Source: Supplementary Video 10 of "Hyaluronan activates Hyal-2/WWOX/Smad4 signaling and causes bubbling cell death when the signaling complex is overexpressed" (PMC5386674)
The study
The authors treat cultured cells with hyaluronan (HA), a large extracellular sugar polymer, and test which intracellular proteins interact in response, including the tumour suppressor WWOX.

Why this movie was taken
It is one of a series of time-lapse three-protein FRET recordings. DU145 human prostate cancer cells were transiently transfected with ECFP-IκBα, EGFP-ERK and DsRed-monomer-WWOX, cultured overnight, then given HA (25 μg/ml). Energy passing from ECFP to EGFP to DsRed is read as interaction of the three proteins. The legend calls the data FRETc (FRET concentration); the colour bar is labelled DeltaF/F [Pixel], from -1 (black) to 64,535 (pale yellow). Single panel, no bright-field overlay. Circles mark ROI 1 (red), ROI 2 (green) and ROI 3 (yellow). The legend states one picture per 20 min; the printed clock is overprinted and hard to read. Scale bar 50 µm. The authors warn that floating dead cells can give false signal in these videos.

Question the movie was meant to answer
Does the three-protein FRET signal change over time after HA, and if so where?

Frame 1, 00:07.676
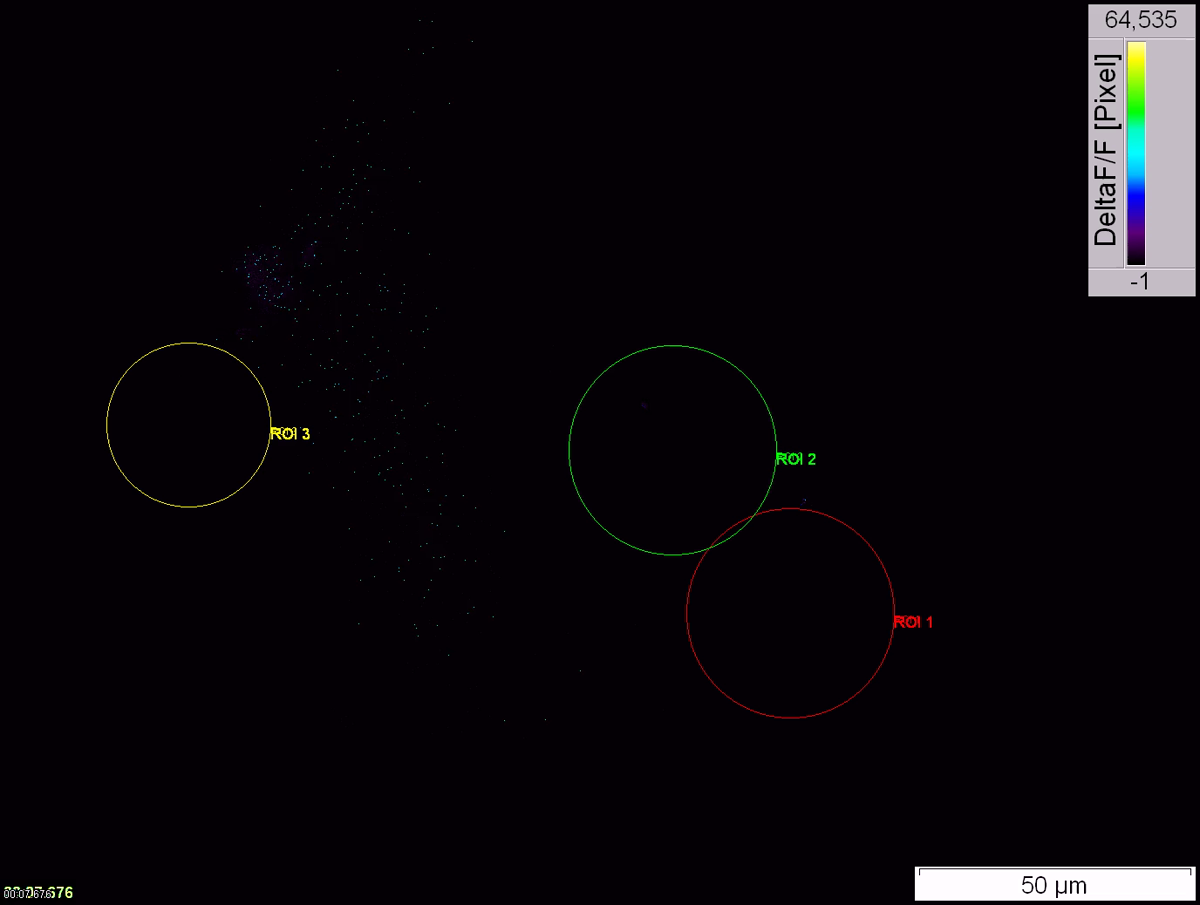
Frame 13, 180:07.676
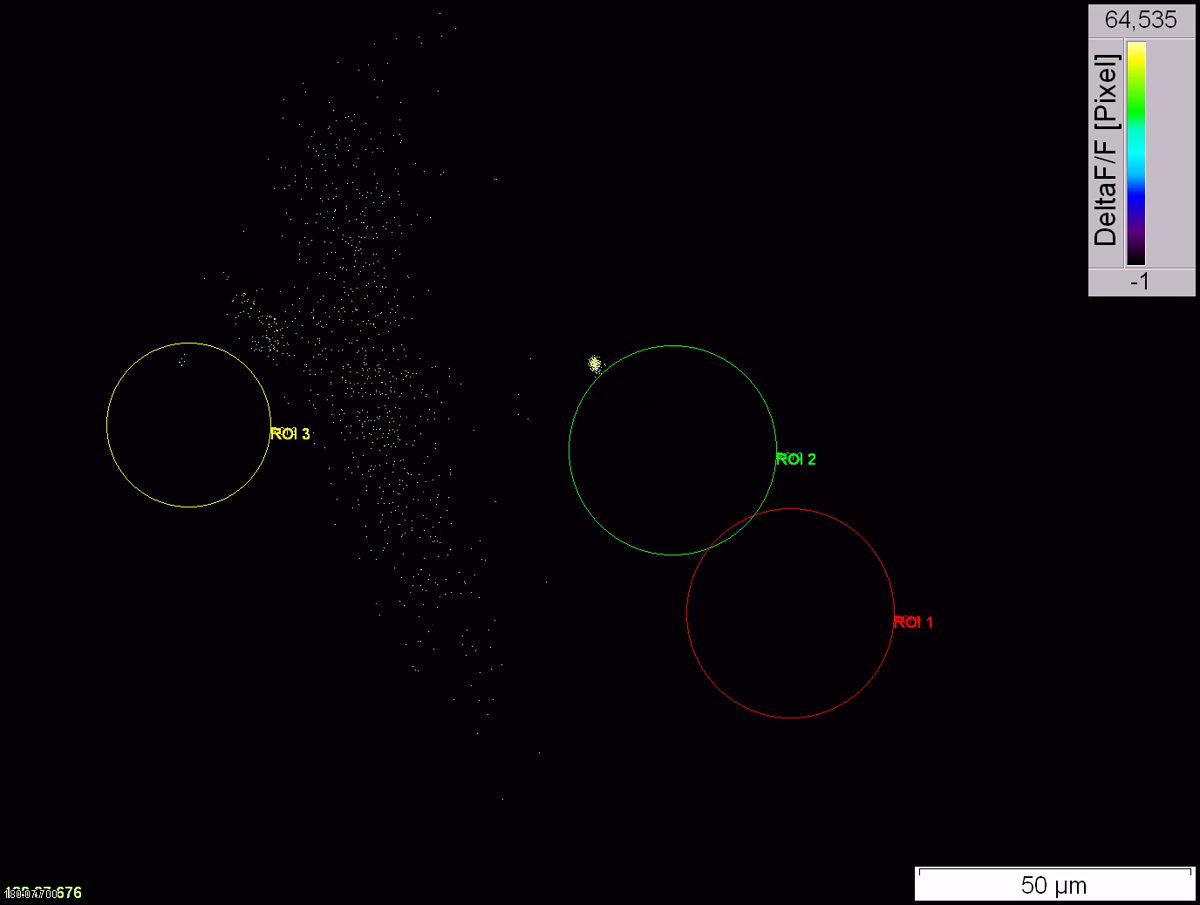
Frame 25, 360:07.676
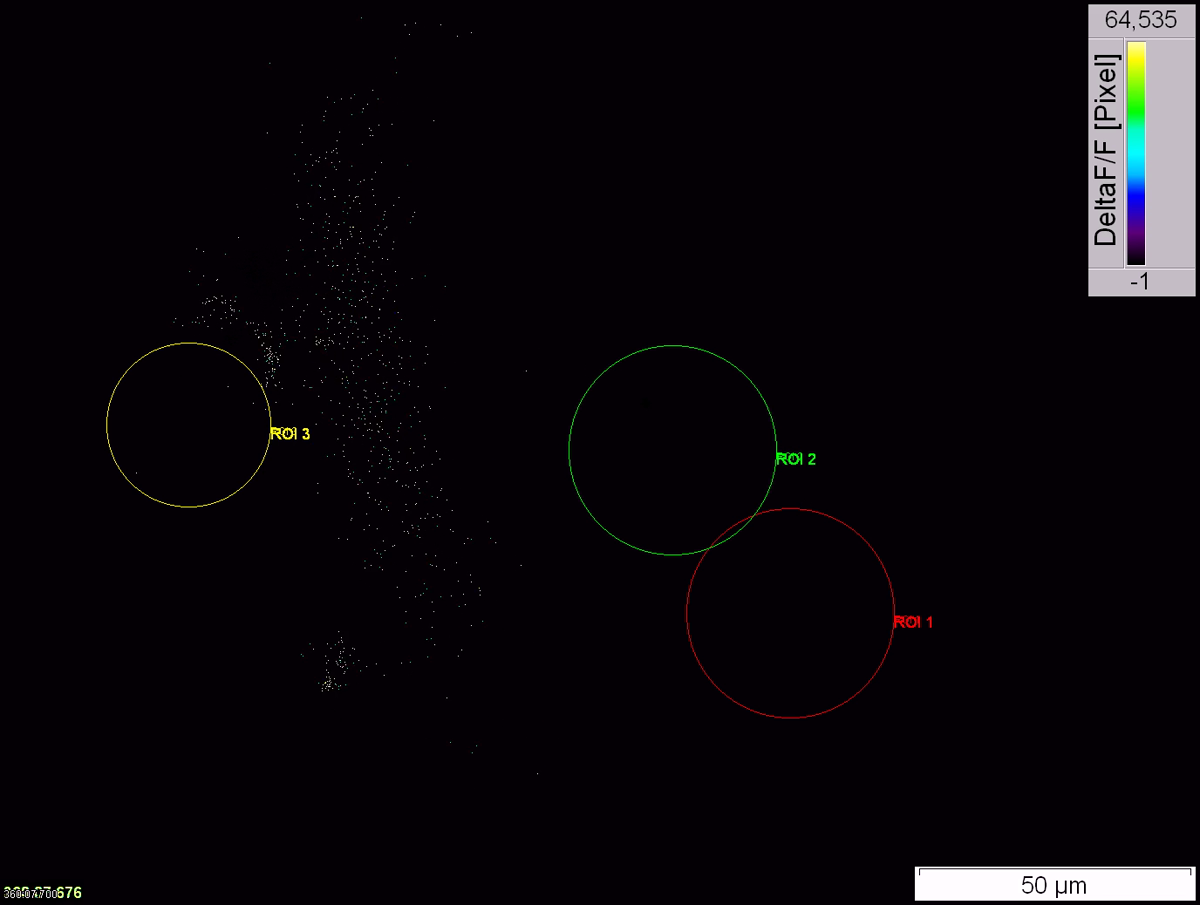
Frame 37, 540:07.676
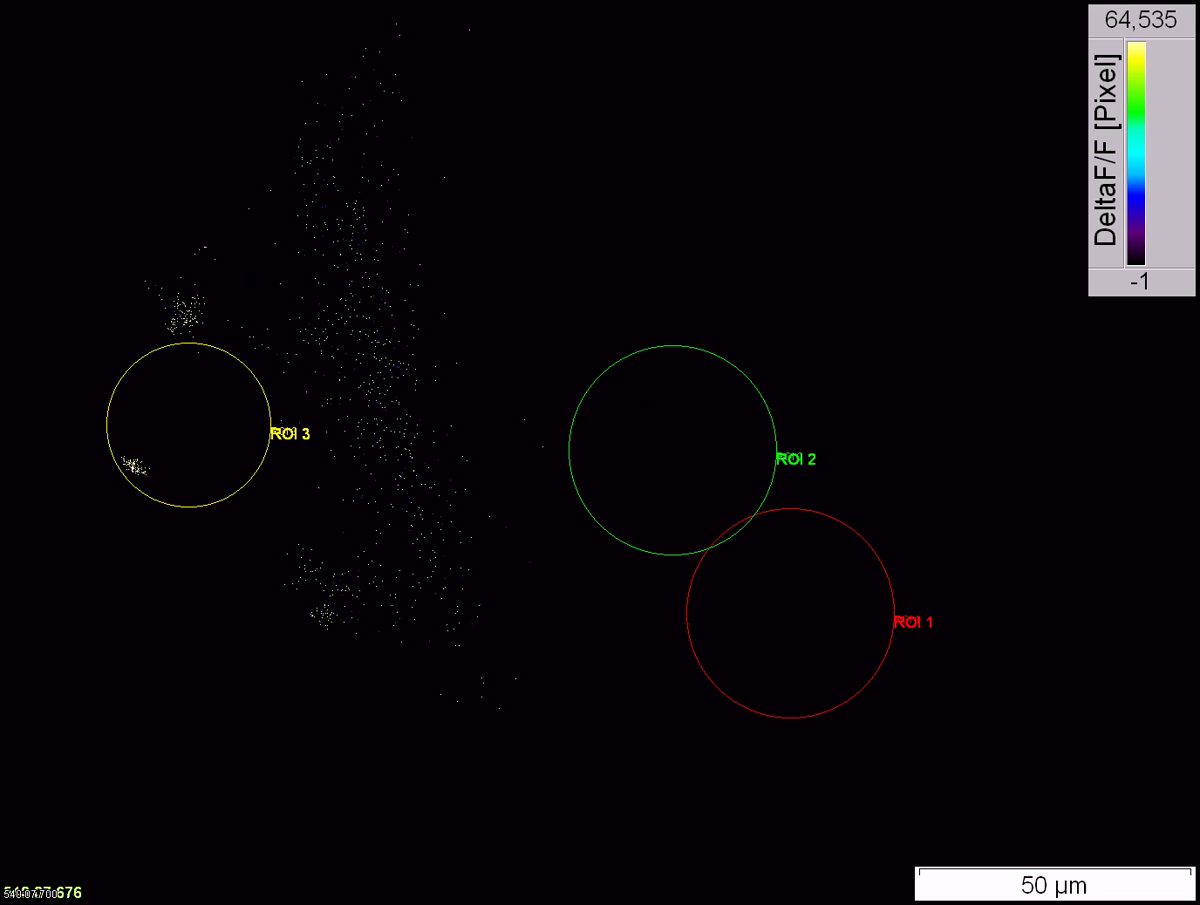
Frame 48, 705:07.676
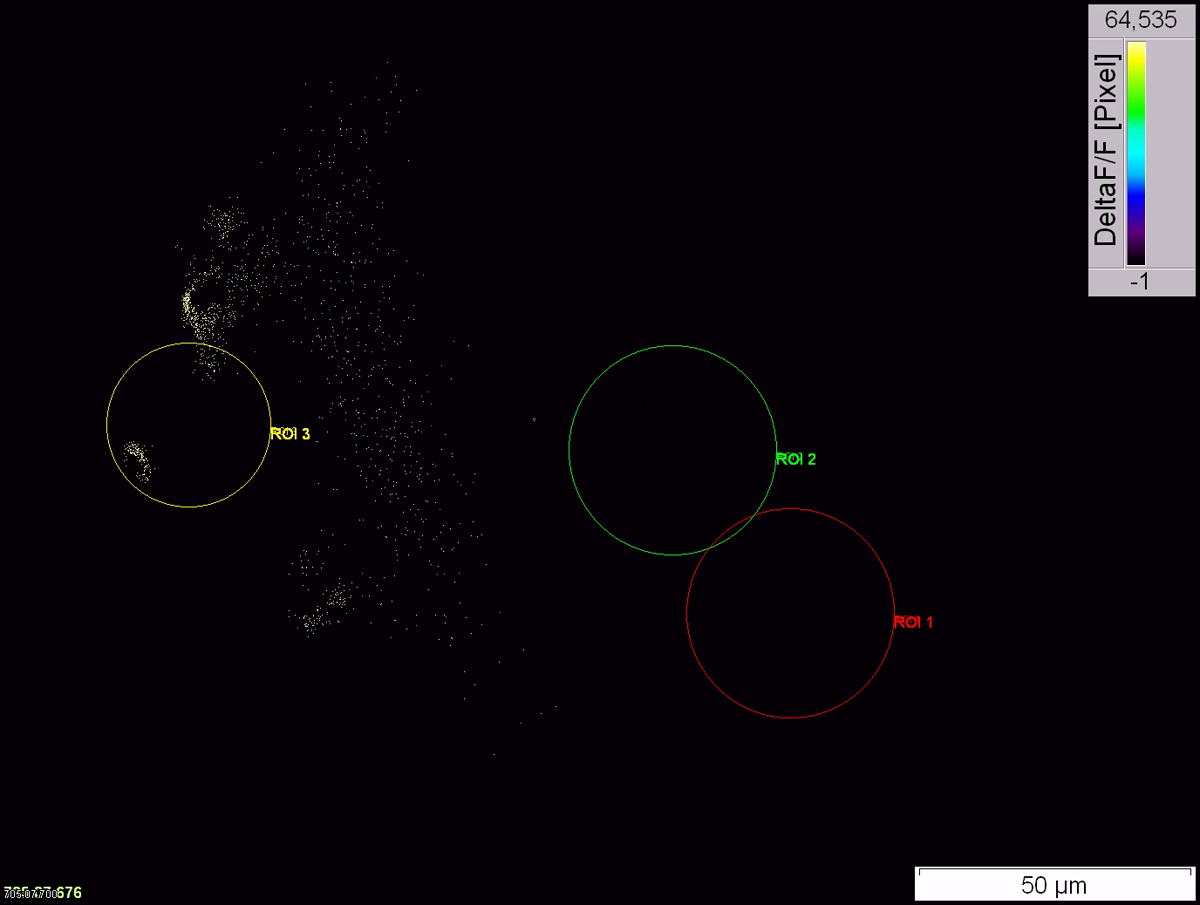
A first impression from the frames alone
The dark 'nucleus' opens where the only patch of frame 1 was. Measured by eye against ROI 3, the centre of the frame-1 patch and the centre of the later dark hole (about 780-1170 min) agree to within about 2 µm, and both are about 10 µm across. I see little sustained signal at that exact spot in the sampled frames between. The scale is labelled DeltaF/F with a floor of -1, the value that ratio gives when F is zero. If an early picture served as baseline, pixels bright at the start would have a large F0 and be suppressed later, leaving a hole. The ring would then be partly an imprint of the first picture, not cytoplasm around a nucleus. Against a pure imprint, the first small hole (about 630-705 min) lay some 8-10 µm away, and the late hole drifts about 4-5 µm toward the long territory. A real nucleus in a cell that returned, or coincidence, remains possible.

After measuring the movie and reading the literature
First pictures leave a hidden imprint in movies
The movie appears to be divided by its own earliest pictures, so an early glowing patch leaves a faint black stain; the later dark "nucleus" overlaps that stain, but is larger than it and is probably mostly a real gap in the signal, which could not be proved without raw images.

Two things limit this report. Without raw channels or a DNA dye the cause of the hole cannot be proved, and my most direct masking test failed its positive control.

A patch about 10 µm wide glows beside ROI 3 in frame 1. From about frame 51 a cell-like ring with a dark centre occupies the same area. The coincidence is real but looser than claimed: centres agree within 2 µm in 2 of 6 windows (frames 57-72) and lie 2.5-4.0 µm apart in the others. It is one hole in one cell.

The first reader suspected that an early picture served as baseline. The pixels support this. After frame 1 the patch becomes blacker than background, as do places lit in frames 2-3. Such marks occur in 4 of 4 DeltaF/F movies. Bright colours are absent from frames 1-3 and appear at frame 4 in 3 of 4; Video 9 is the exception. In Video 5 the marks sit where frames 1-3 were lit (floor rate 0.50-0.61), not frames 4-6 (0.02-0.15). Video 1 mostly agrees; this movie is weak and Video 9 does not separate. The formula is inferred. In Video 5 the display hides signal seen in its overlay: pixels lit only in frames 1-3 are dark more often than pixels lit only in frames 4-6 in 4 of 4 windows, narrowly in the last.

Did this make the "nucleus"? Probably not mainly (0.6 against 0.27). About half of the hole in frames 57-72 lies outside the imprint, a smaller ring with its own hole appeared elsewhere earlier, and bright signal later runs over the lower imprint as often as beside it. Against this, the imprint is darker than 98-99% of shifted copies in frames 57-72, its core is dimmer than its neighbours in 8 of 8 windows, and the hole's motion, which would have excluded an imprint, was not reproduced by a second measure. A real gap overlapping a faint imprint, with some contribution from it, fits best.

The wider consequence is a possible caution about onset. Figure 7A, B, D and E show three low bars and a rise at the fourth. In Video 6 the overlay is already red at frames 2-3, before the DeltaF/F movie of the same cells jumps; Video 2 does not show this. So 1 of 2 testable pairs supports it. The supplement page for Video 10 shows this ring and hole without comment, and neither the paper nor the opened passages of the group's review mention a baseline. Fixed-pixel ghosts are ordinary knowledge; the finding is an artefact in this dataset.

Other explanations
1. Hole mainly an imprint of frame 1: 0.27. For: 1.6-1.7 µm match in 2 of 6 windows, shifted-mask result, core dimness in 8 of 8 windows, proven masking in Video 5, and motion not established. Against: half of the hole lies on pixels without a baseline mark; bright signal later on the imprint.
2. Pure coincidence with no imprint contribution: 0.25, a subset of (b). For: isolated frame-1 pixels show no suppression; post-hoc match. Against: core dimness.
3. The cell of frame 1 left and returned: 0.15, compatible with (b). No bright field here, so untested.
4. Marks from video compression: 0.04 as the whole cause. Compression does spread low values around any lit pixel (floor 0.07 at later-lit pixels in main, against 0.005 never lit), which weakens the main-movie test, but cannot give the frames 1-3 versus 4-6 contrast in Video 5.
5. Frame-4 jump is wholly an HA response after pre-HA frames: 0.15. For: Video 2 overlay has almost no red until frame 4-5. Against: jump also in Videos 9 and 10, both labelled no signalling; Video 6 already red at frames 2-3.

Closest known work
Nearest opened paper: PMC5864757 (passages), the same group's review: FRETc corrected for cell-free background and bleed-through with Olympus software, and an early rise read as a "driver" phase. Same assay; no per-pixel early-frame baseline in the passages read. PMC5386674 (source, opened): same movies, no mention of baseline or imprint.
Abstract only, not opened: PMC9941493 (pixel-by-pixel autofluorescence-corrected FRET), PMC2603592 (registration for FRET in moving cells), PMC6224482 (motion artefacts in optical mapping); all neighbouring problems.
That a fixed-pixel F0 leaves ghosts of moving objects, and that near-zero F0 inflates DeltaF/F, is established knowledge. What is left as new is only its presence in these movies. I found no published note of it, though the search reaches titles and abstracts only.

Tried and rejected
Self-suppression of isolated frame-1 pixels in the long territory: none (161 pixels, 0.0128 vs 0.0115 shifted). Patch peaks (46): 0.0234 vs 0.0222 overall, 0.019 vs 0.025 +/- 0.008 in f46-79, not significant. Local-neighbour test: failed positive control (0.109 vs 0.086). Edge test on imprints: white about 0.02-0.03 inside vs 0.04-0.07 outside in Videos 1 and 5, expected direction. Overlay-conditioned test in Video 1/2: no baseline-positive overlay pixels, so no result. Source-frame test: clear in Video 5, mostly in Video 1, weak in main, unseparated in Video 9. Second hole-position measure did not reproduce the motion of the first. First hole-fit script gave nothing and was rerun.

